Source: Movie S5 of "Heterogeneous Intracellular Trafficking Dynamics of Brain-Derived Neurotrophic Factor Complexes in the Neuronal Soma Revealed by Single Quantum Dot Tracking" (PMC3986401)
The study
The authors attach BDNF, a growth factor that binds the TrkB receptor, to quantum dots (QDs, very bright and photostable particles) and follow single QD-BDNF complexes in live cultured rat nodose ganglion sensory neurons.

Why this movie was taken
It is one of the examples of QD-BDNF inside the cell body (soma). Neurons received a brief pulse of QD-BDNF (about 1 min), were washed and filmed at 37°C; the segments shown come from 3-12 min after the pulse. White dots are QD-BDNF fluorescence; single QDs can blink on and off. The red line is the path of one tracked complex. The yellow box is not explained in the caption. One greyscale panel, widefield epifluorescence, one fixed focal plane at about mid-height of the soma, so dots can leave focus. Acquired at 18 frames/s; the printed clock runs from -5.563 to 35.453 s over 199 frames, about 0.2 s per movie frame. What time zero marks is not stated. Scale bar 5 µm.

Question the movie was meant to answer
How does an individual QD-BDNF complex move within the neuronal soma over time?

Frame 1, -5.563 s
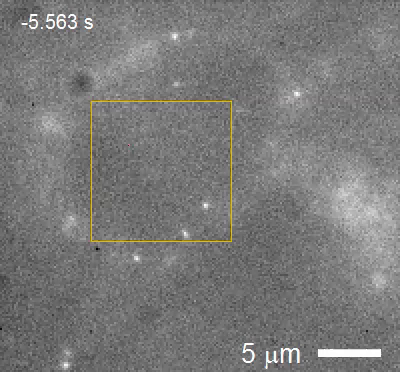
A sensory neuron of the nodose ganglion is handling a small dose of BDNF, minutes after a pulse of about 1 min. From other work, BDNF binds TrkB at the plasma membrane, the receptor dimerises and signals, and the neuron internalises the ligand-receptor pair into endosomes. Within the soma, these vesicles can be confined by the crowded cytoplasm or cytoskeletal tethers, diffuse, or be carried along microtubules by dynein and kinesins, toward recycling, degradation or continued signalling. The experiment asks which of these motions a single complex shows, and whether it switches between them.

At this moment the neuron holds sparse, well-separated QD-BDNF puncta, as expected from a brief pulse, and few enough to follow singly. Several are sharp and so near mid-soma focus; the broad hazy patches probably combine out-of-focus QDs and autofluorescence. Puncta and haze trace a rough ring about 18-20 µm across, a plausible soma size, so many puncta probably lie at or just under the cell edge. The dim area inside could include the nucleus, but no membrane or nuclear marker confirms either. The tracked complex has only a starting mark inside the ring, with no clear punctum beneath it, so it may be blinked off, out of focus or not yet arrived. One frame cannot reveal motion, nor prove that any given punctum is inside an endosome.

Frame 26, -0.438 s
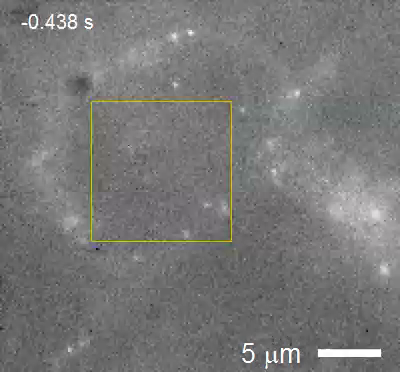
Over these five seconds the neuron holds most of its QD-BDNF complexes in place. Several sharp puncta around the dim central area stay within a few tenths of a micrometre, far less than free diffusion of a small particle would allow. They are probably in endosomes that are tethered or caged by the crowded cytoplasm, though complexes still bound to slow or anchored surface TrkB would look the same. Their brightness rises and falls without displacement, which fits QD blinking or slight focus changes rather than loss or arrival of cargo.

One pair, well outside the ring, behaves differently. It sits on a faint narrow band that runs past the soma, probably a neurite. One punctum barely moves while its partner wanders, closes on it until the two overlap at about -2.3 s, and is on the other side by -1.5 s, roughly 2 µm from where it was. The move follows the band, so the partner probably passed its neighbour by diffusing or being carried along a thin process; the overlap leaves its identity slightly uncertain.

The tracked complex still shows no clear punctum or path at its mark, so its motion cannot yet be judged.

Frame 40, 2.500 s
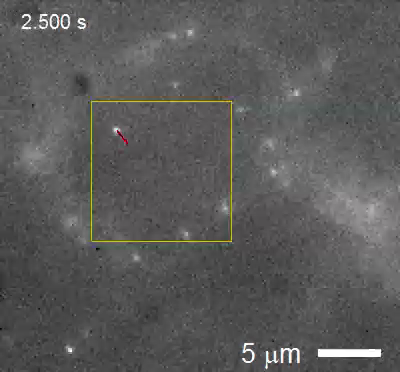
The neuron now appears to be transporting the tracked QD-BDNF complex rather than merely holding it. The complex emerges as a faint punctum at clock zero, so zero probably marks the start of its track. It sharpens by about 0.6 s, either by rising or sinking into focus or by recovering from a blink, then advances about 1.5 µm in 2.5 s along a nearly straight path toward the nearest hazy periphery. That mean of roughly 0.6 µm/s, with a slower stretch after about 1 s and no obvious reversal, fits a vesicle pulled by motors along a microtubule. Diffusion could cover this distance, but would rarely hold one heading. Outward direction alone does not separate kinesin from dynein, since microtubule polarity in the soma is not shown.

Most other complexes stay put, so this is local transport, not movement of the whole cell. One far-side punctum blurs before vanishing, suggesting it left the focal plane.

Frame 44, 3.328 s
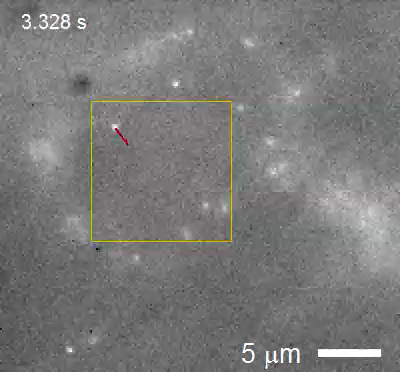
The neuron keeps moving the tracked complex along the same line, but more slowly. The complex advances only about 0.3 µm in 0.8 s, or 0.3-0.4 µm/s against the earlier mean of about 0.6, and extends its net path to roughly 1.7 µm without turning back. It stays sharp, so it is travelling close to the focal plane. The kept heading still favours motors on a microtubule; the slowing could reflect crowding, brief pauses or competing motors, but with steps this small localisation error also matters.

Elsewhere, most complexes hold position while their signals flicker. Two puncta become visible, one on the opposite side of the central area and one near the periphery, most simply by QDs recovering from a blink or entering focus rather than by new uptake, since free ligand was washed away. The mobile member of the distant pair shifts by about half a micrometre while its neighbour stays put, so that complex is still mobile, if it is the same one.

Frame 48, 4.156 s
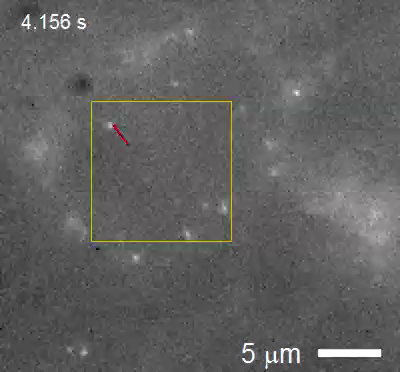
The neuron is still carrying the tracked complex toward the nearest hazy periphery, but its path now bends. The complex moves about 0.4 µm in 0.8 s, a pace similar to the earlier run, and its last step veers sideways. The drawn path has not yet caught up with it. A curved microtubule, a switch between tracks or the start of a freer phase could each explain this, and one small step cannot separate them. The complex goes dark at 3.5 s and is back close to the same place by 3.7 s. That fits a blink, and so probably a single QD, better than a trip out of focus.

In the distant pair, the mobile complex comes back along the band toward its stationary neighbour, closing from about 2 to 1.1 µm in irregular steps. Turning back weakens my earlier idea of motor-driven transport there: diffusion along a thin process, in a vesicle or on surface TrkB, is at least as likely. Most other complexes stay put and only flicker.

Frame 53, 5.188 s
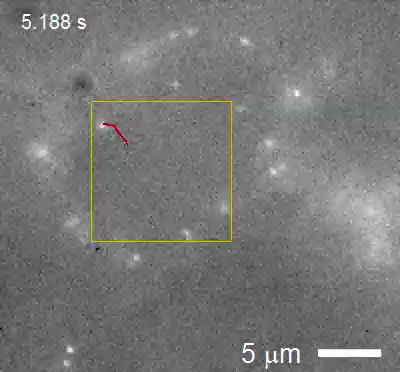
The neuron carries the tracked complex onto a new heading and holds it there, so the sideways step at 4.156 s was a real turn. The complex bends roughly 45° from its first path, then advances about 0.5-0.6 µm in 0.65 s, nearly straight and at 0.8-0.9 µm/s, before slowing to a crawl over the last 0.4 s. Two straight segments joined by one bend fit a motor-driven vesicle switching microtubules at a crossing, or following one bent track, better than the freer phase I considered. The final slowing could be a pause, but a few tenths of a second cannot establish it.

In the distant pair, the mobile complex slides past its stationary neighbour to the other side, never closer than about 0.8 µm, and shifts roughly 1.6 µm along the band overall. It behaves as if it moves freely along a process about 1 µm wide while its neighbour is fixed nearer one edge; a brief signal gap leaves identity uncertain. Most other complexes keep their positions while flickering. One becomes visible near the far periphery, probably by recovering from a blink or entering focus.

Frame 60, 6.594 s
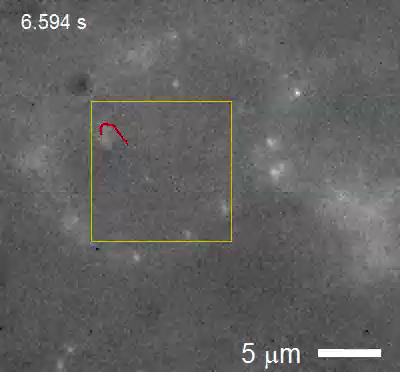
The neuron stalls the tracked complex, then sends it off on a third heading. The complex stays almost in place until about 5.6 s, so the slowing I called uncertain was a real pause of around 0.8 s. It then turns by roughly 90° and covers about 0.7 µm in 0.6 s, and continues at a similar pace, curving back toward its start. Pause, turn and run would fit a vesicle stalling at a microtubule crossing and engaging another track. However, repeated turning within a few micrometres also leaves room for diffusion or drift with the cytoplasm. The complex no longer heads toward the periphery: its path lengthens while its net distance from the start shrinks.

The complex also blurs and fades from about 6.0 s, while its neighbours remain sharp, so it is probably leaving the focal plane and its true path is partly hidden. Only the last dimming is shared across the field. Most other complexes hold position, and the distant mobile one shifts about half a micrometre.

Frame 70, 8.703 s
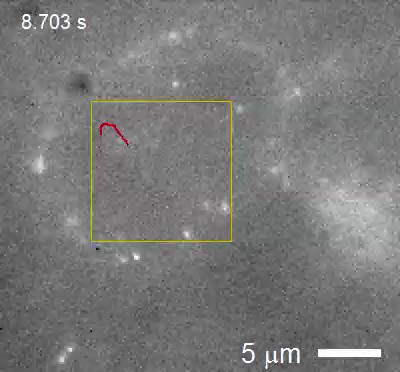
The neuron carries the tracked complex back toward its start while it sinks or rises out of the focal plane. The drawn path stays frozen, but the complex does not stop: its blurred spot keeps moving at roughly 0.8 µm/s until about 8.3 s, then rests about half a micrometre from the starting point. The light spreads into a broad disc with a compact centre, as an out-of-focus point does, so this is vertical movement rather than a blink, arrest or degradation. The sideways position is known only to a few tenths of a micrometre. A sustained retreat at this pace fits motor transport, perhaps by an opposing motor or along another microtubule.

In the distant pair, the mobile complex closes from about 1.5 µm to within roughly 0.5 µm of its neighbour by 7.0 s, stays beside it for over a second, then is about 1.1 µm away again on the original side. Its path still follows the narrow band.

Most other complexes keep their positions while flickering or changing focus. Next to one of them, on the near edge of the soma, a second complex becomes visible about 1.1 µm away at 8.3-8.5 s. The peripheral haze brightens along with the general background, so it does not indicate new uptake.

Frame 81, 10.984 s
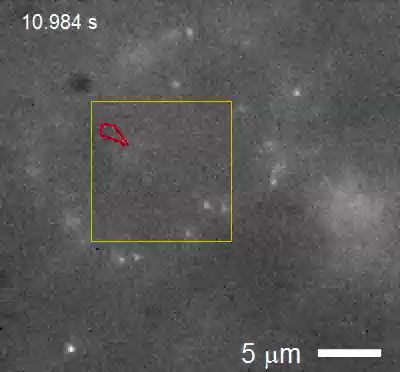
The neuron has brought the tracked complex back to where its path began. The complex stays blurred and out of focus, but the disc-shaped spot can be followed: it rests about half a micrometre from the start until around 9.5 s, then drifts forward by 0.5-0.7 µm and reaches the start by about 10.8-10.98 s. The drawn track resumes at 9.5 s with a long straight segment that replaces the slightly curved retreat already made out of focus. Because the blur was never lost, the identity is fairly secure, though its position is uncertain by a few tenths of a micrometre. The complex has made an excursion with little net displacement. Opposing motors or different microtubules could produce that; cytoplasmic flow is less likely, since neighbours hold still.

In the distant pair, the mobile complex passes to the other side of its neighbour and reaches about 1.1 µm there, before only one punctum is resolved. Passing freely back and forth argues against a tether between the two and for movement along the band. Neighbouring complexes elsewhere brighten and dim independently, as blinking QDs would.

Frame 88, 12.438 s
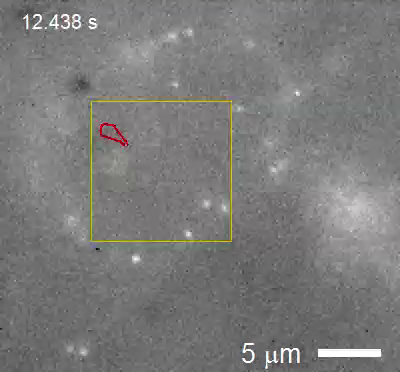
The neuron moves the tracked complex past its starting point while it is still far out of focus, so the unchanged drawn path is not evidence of a stop. The broad disc of blurred light slides steadily to about 1.5 µm beyond the start. It is continuous with the disc seen since about 7 s, so it is very probably the same complex, though its exact position is uncertain.

On the near edge of the soma, two complexes that had stayed about 1.1 µm apart converge. From about 11.4 s one shifts toward its stationary neighbour, halving the gap by 12.0 s, and from 12.2 s only one punctum is resolved. That punctum is clearly brighter than the stationary one alone had been, so the two have most likely come to lie within the optical resolution limit rather than one having blinked off. Short motor-driven movement or confined diffusion could do this; fusion is not shown.

In the distant pair, the mobile complex passes from one side of its neighbour to the other, never more than about 1.1 µm away, again along the band.

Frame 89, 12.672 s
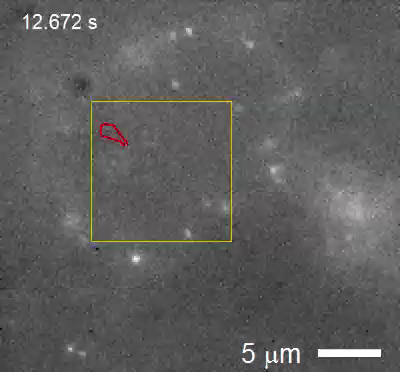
The neuron makes no resolvable change in how it handles its QD-BDNF over this quarter second. The tracked complex gains no new path, and its broad, out-of-focus glow stays in about the same place beyond the track's end. The background dims across the whole field at the same time, so the weaker glow shows neither departure nor degradation.

Other complexes keep their positions while their signals change in opposite directions. One near the central area almost disappears and a peripheral one weakens, while another peripheral punctum brightens despite the lower background. Such independent changes fit QD blinking, perhaps with small focus shifts, better than a shared cellular response. In the distant pair the two members trade brightness but stay about 1 µm apart, an interval too short to tell diffusion from a pause.

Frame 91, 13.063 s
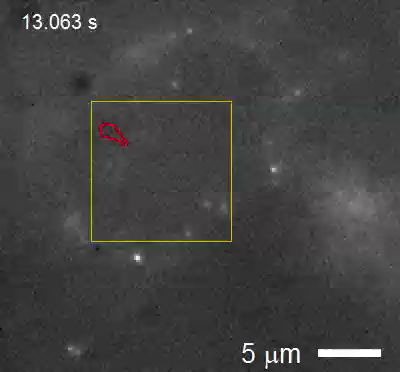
The neuron keeps most QD-BDNF complexes where they were over these 0.4 s, while the tracked complex starts to come back toward focus. No new path is drawn, but its glow gathers into a small faint spot that shifts about 0.3-0.4 µm further from the start. The haze and the background dim together across the whole field, so this is probably a change in illumination or display rather than loss of BDNF from the cell.

Individual complexes still switch independently. One near the central area vanishes at about 12.9 s and is back at the same spot by 13.06 s, while a neighbour about 2-3 µm away stays visible throughout. A dark gap that short, without displacement, fits a blink better than a trip out of focus. A peripheral punctum fades by 12.9 s and does not recover, which a longer blink or loss of focus could equally explain.

In the distant pair, the mobile complex moves from about 1 µm to roughly 0.7 µm from its stationary neighbour, another small step along the band.

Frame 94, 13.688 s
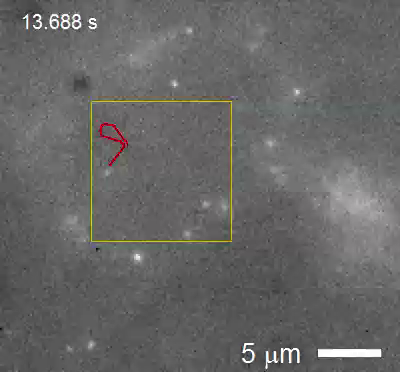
The neuron has moved the tracked complex well past its starting point and brought it back to the focal plane. The spot sharpens steadily and covers about 0.7 µm in the last 0.6 s, roughly 1 µm/s. The drawn path resumes by 13.45 s with a straight segment of about 2.2 µm, and by 13.69 s the punctum lies about 0.5 µm beyond its end. The out-of-focus glow seen in between connects the two ends, so the identity is fairly secure, and it followed roughly the same route, first onward from the start and then bending. A sustained pace of 0.7-1 µm/s on changing headings fits motor transport; the straight line overstates how sharp the turn was.

In the distant pair, the mobile complex goes from about 0.6 to 1.7 µm from its stationary neighbour, mostly in the last quarter second, so the two are not held close together.

Elsewhere, one peripheral punctum fades while its neighbour 2 µm away brightens, consistent with independent blinking or focus changes.

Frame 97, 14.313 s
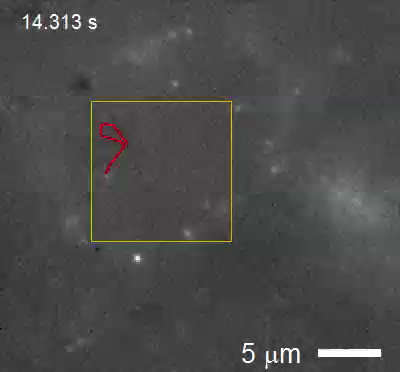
The neuron slows the tracked complex almost to a halt after its roughly 2 µm displacement past the starting point. The complex stays within about 0.1 µm until 14.08 s, then shifts perhaps 0.2 µm further. The path has now caught up with the punctum, so its lengthening mostly records the earlier move. The punctum remains visible though faint, so this looks like a real slowing, at least within the focal plane. A motor-driven vesicle pausing would fit, as would one caught in crowded cytoplasm; 0.6 s is too short to separate them.

In the distant pair, the mobile complex comes back from about 1.7 to 1 µm from its stationary neighbour, another reversal along the band, as diffusion would give.

Near the central area, one complex fades out by 14.08 s and is back at the same spot by 14.31 s, as a blinking QD would. The final dimming is shared across the field, so it does not show loss of BDNF.

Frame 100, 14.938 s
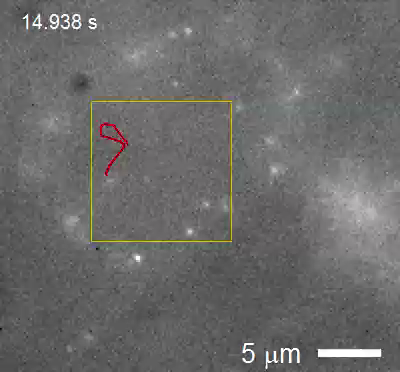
The neuron sets the tracked complex moving again, slowly. After holding still until about 14.55 s, the complex shifts roughly 0.3-0.4 µm by 14.73 s and slightly further by 14.94 s, still away from its starting point but veering a little to one side, and the drawn path lags behind it. The halt I described was therefore brief, as in a pause between motor-driven steps, but a displacement this small could equally be diffusion within crowded cytoplasm. The complex also looks broader at the end, so it may be drifting out of focus again.

In the distant pair, the mobile complex goes from about 1 to 1.7 µm from its stationary neighbour within a quarter second, then stays near that distance. It keeps moving up and down the same band.

Near the central area, one complex emerges from a faint blur by 14.73 s, by blinking on or entering focus. The final brightening spans the whole field, so it does not show added BDNF.

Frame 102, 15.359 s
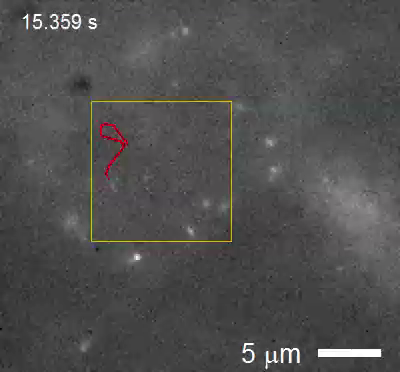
The neuron keeps the tracked complex creeping forward, away from its starting point. The complex shifts about 0.3-0.4 µm, mostly within the first 0.2 s, and the path again lags behind it. This sideways-leaning step continues the veer noted earlier, so the complex is probably turning rather than jittering about one spot. A vesicle stepping along a curved or new microtubule would fit, but the signal is now a faint smear that may be leaving focus, so its position is uncertain and diffusion remains possible.

In the distant pair, the stationary complex goes dark by 15.36 s, as in a blink. The single spot left lies about 1.1 µm from its site, so it is the mobile complex, which has come back along the band from about 1.7 µm; the two have not met.

One peripheral complex fades from view while another, about 4-5 µm away, brightens even though the whole background dims, consistent with independent blinking or focus changes. Most others hold position.

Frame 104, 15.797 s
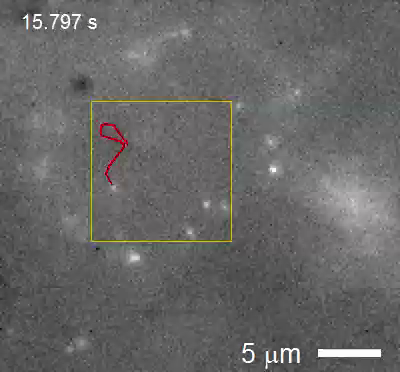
The neuron holds the tracked complex nearly still after its turn. The complex shifts no more than about 0.2-0.3 µm and becomes a compact punctum again by 15.80 s, while the path grows mainly by catching up with it. The return to focus supports my earlier reading that the complex turned rather than jittered in place. A motor-driven vesicle pausing on a new or curved track would fit, but so would slow diffusion in crowded cytoplasm.

In the distant pair, the stationary complex is still dark at 15.61 s and is back at its own site by 15.80 s. The mobile one stays about 1.1 µm away on the same side throughout.

On the near edge of the soma, the two complexes that merged into one spot at about 12.2 s begin to separate: the spot is drawn out to one side by 15.80 s. Their meeting was therefore probably a temporary overlap of about 3.5 s, not fusion.

Near the central area, one complex dims at 15.61 s and is back in place by 15.80 s, as in a blink. Another becomes visible toward the far periphery. The final rise in haze is shared across the field, so it does not show new uptake.

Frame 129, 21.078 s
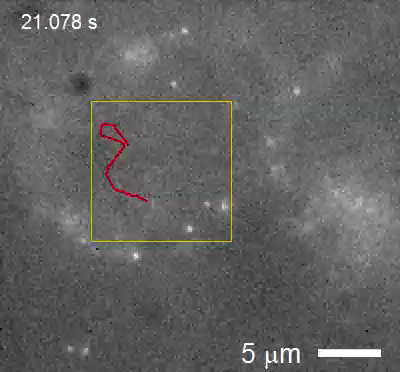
The neuron now drives the tracked complex on its longest sharp run. After resting until about 16.6 s, the complex turns by roughly 40° and covers about 2.6 µm by 19.6 s, nearly straight, at about 0.9 µm/s. Its displacement grows almost with the square of time, which diffusion does not give, and neighbouring complexes stay put, which argues against cytoplasmic flow. The likeliest cause is motor pulling on a microtubule, so the earlier creep and turn probably marked engagement with a new track. The run crosses the interior, several micrometres inside the ring of edge puncta. From about 19.6 s the complex slows to roughly half that pace and is very faint by 21.08 s, so it is probably leaving focus.

At the soma's edge, two complexes prove mobile. The merged pair parts to about 1 µm by 16.0-16.6 s before its fainter member is lost. On the opposite side, a complex that had held still for about 20 s slides about 1 µm along the edge between 18.1 and 19.4 s, then starts back, as surface TrkB or a cortical vesicle might.

In the distant pair, the mobile complex moves past its neighbour along the band, reaching about 1.6 µm at most. A stationary complex across the central area gradually becomes distinct, probably by entering focus, while another dims in place by 21.08 s.

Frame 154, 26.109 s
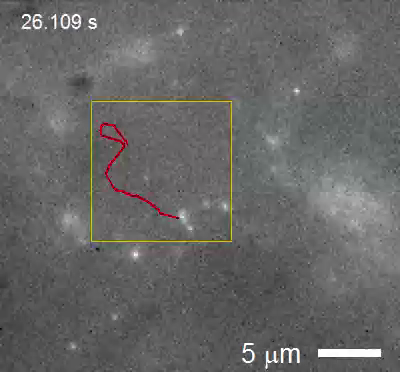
The neuron keeps the tracked complex moving in the same general direction, while it dips out of focus and back. The drawn path halts at 22.7 s until at least 25.3 s, but the complex does not. A faint spot advances about 0.8 µm from 21.1 to 22.1 s, then broadens into a disc that creeps on at roughly 0.5 µm/s and sharpens again from 24.5 s. By 26.1 s it is bright, about 1.6 µm beyond the path's earlier end and about 1.2 µm from a stationary complex on the ring. Cargo has thus been brought from the interior to near the probable cell edge. Gentle bends without reversal support a motor-driven vesicle on a microtubule, running with changes of speed.

In the distant pair, the members stay about 0.8-1 µm apart until 24.5 s, when both are visible. One punctum is then 2.6 µm away by 25.3 s and 4 µm by 26.1 s, moving along the band toward the soma at 2-3 µm/s. If it is the mobile complex, fast diffusion in a thin process or a brief motor run could do this; mistaken identity remains possible.

The complex sliding along the far edge returns by about 21.9 s and then drifts back again by 26 s. Most others hold position.

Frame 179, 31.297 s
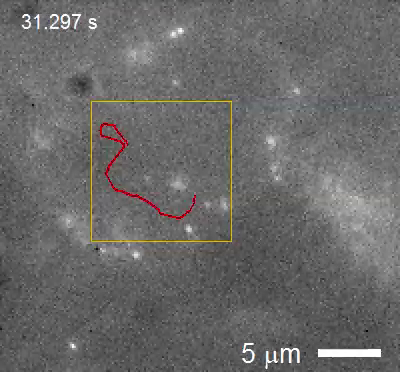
The neuron carries the tracked complex around a tight bend instead of onward. The complex curves steadily at roughly 0.6-1.2 µm/s until 28.8 s, then blurs and slows. The drawn path stops there, but a faint spot continues the curve and lies about 1.5 µm beyond it by 31.3 s. If this is the same complex, it has nearly reversed heading and is now moving toward the central area. A smooth hook would fit a motor-driven vesicle on a curved microtubule or switching between tracks, without needing motor reversal; the blur suggests it also leaves the focal plane. It passes within about 1-1.5 µm of stationary complexes without stopping beside them.

In the distant pair, the separated complex turns back, from 4 to about 3.3 and then 2.4 µm from its neighbour by 27.8 s, before being lost from view. This weakens the motor capture I proposed; wider-ranging diffusion or back-and-forth transport is as likely. Most others stay put and flicker.

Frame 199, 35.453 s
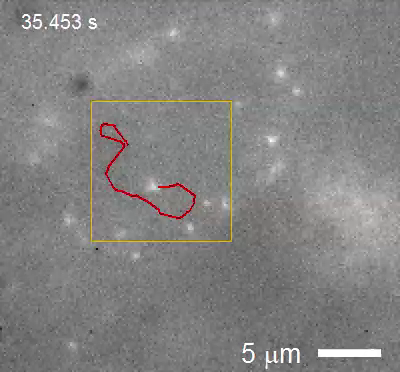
The neuron turns the tracked complex fully back and carries it almost antiparallel to its incoming run, about 1.5-2 µm to one side. The path now extends to the faint spot beyond the bend, supporting it as the same complex. It creeps about 0.3-0.4 µm until 32.8 s while sharpening, then covers roughly 1.6 µm by 35.45 s, nearly straight at about 0.6 µm/s, before broadening. A kept heading with changing speed still favours motors on a microtubule, on a curved or second track. It ends only about 4 µm from its start after a drawn route of roughly 24 µm, including bridged gaps, so its mode changes without net delivery.

The distant "pair" needs correcting: at 32.8 s the stationary complex has two neighbours, about 1.3 and 3 µm away. What I followed as one mobile complex may therefore have been more than one moving along the same band. The farther one appears about 4.5 µm away by 33.4 s, then is lost. Most others hold position and flicker.

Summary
Minutes after a brief BDNF pulse, this sensory neuron holds most of its QD-BDNF complexes nearly in place, many on a ring that is probably the soma's edge, while moving at least one through the interior. From other work, TrkB-bound BDNF enters endosomes that motors can carry along microtubules; none of these parts is labelled here.

From 0 to about 4 s the tracked complex advances nearly straight. It turns, pauses at about 5-5.6 s and turns again. From about 6 s it leaves focus, but its blurred disc can be followed: it returns almost to its start by 8.3 s, rests, then passes the start at about 10.8-11 s and is back in focus by 13.7 s. It pauses and creeps, then runs about 2.6 µm at about 0.9 µm/s (16.6-19.6 s). It continues more slowly, partly out of focus, nears the probable cell edge at 26 s, bends tightly at 27-31 s and has turned back by 35.45 s, ending about 4 µm from its start after roughly 24 µm of drawn route. Motor transport with pauses and track changes is the likeliest explanation.

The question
The complex moves intermittently: straight runs at roughly 0.6-1 µm/s alternate with slow or paused phases and turns, and it retraces ground without net delivery. The movie answers this partly. The clearest evidence is the run from 16.6 to 19.6 s, where displacement grows almost with the square of time, and the gently bending progress to 26.1 s. The frame at 5.188 s shows the first turn, 15.359 s the second departure, and 35.453 s the whole route. The intervals 7-13.4 s and 22-25 s are less precise, because the complex is out of focus and the drawn line stalls or bridges the gap. One plane and one track cannot show how typical this is, and motors, microtubules and endosomal membrane are inferred. In other cells, Rab5 endosomes alternate runs with pauses that appear to be motor-engaged rather than detached (PMC12937800), so a pause here need not mean release from the track.

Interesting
1. Turns often accompany pauses (5-5.6 s, 14-16.6 s). The vesicle may stall at microtubule crossings and change tracks. Moderately sure of the pattern, unsure of the cause. Test: image labelled microtubules with QD-BDNF; apply nocodazole or a dynein inhibitor.

2. Outside the soma, complexes move back and forth along a faint band about 1 µm wide, probably a neurite, past one fixed complex. Their spread along it grows linearly with time (about 0.4-0.5 µm²/s), unlike the tracked run, so most of this looks like diffusion, perhaps on surface TrkB. Similar back-and-forth BDNF motion is described in sensory axons (PMC9008462). Sure of the contrast, unsure of the compartment and of identities. Test: label the membrane and quench surface QDs.

3. Edge complexes are not permanently fixed. One slides about 1 µm along the edge and back from 18 s; two overlap from about 12.2 to 15.8 s, as bright as both together, and then part; one near the tracked complex's final bend shifts about 0.5 µm, mostly at 13-20 s, against a shared drift of about 0.2 µm. They may be surface receptors, or vesicles on loose tethers. Fairly sure of the movements, unsure of the cause. Test: co-label membrane, Rab5, Rab7 and Rab11, with and without actin or microtubule disruption.

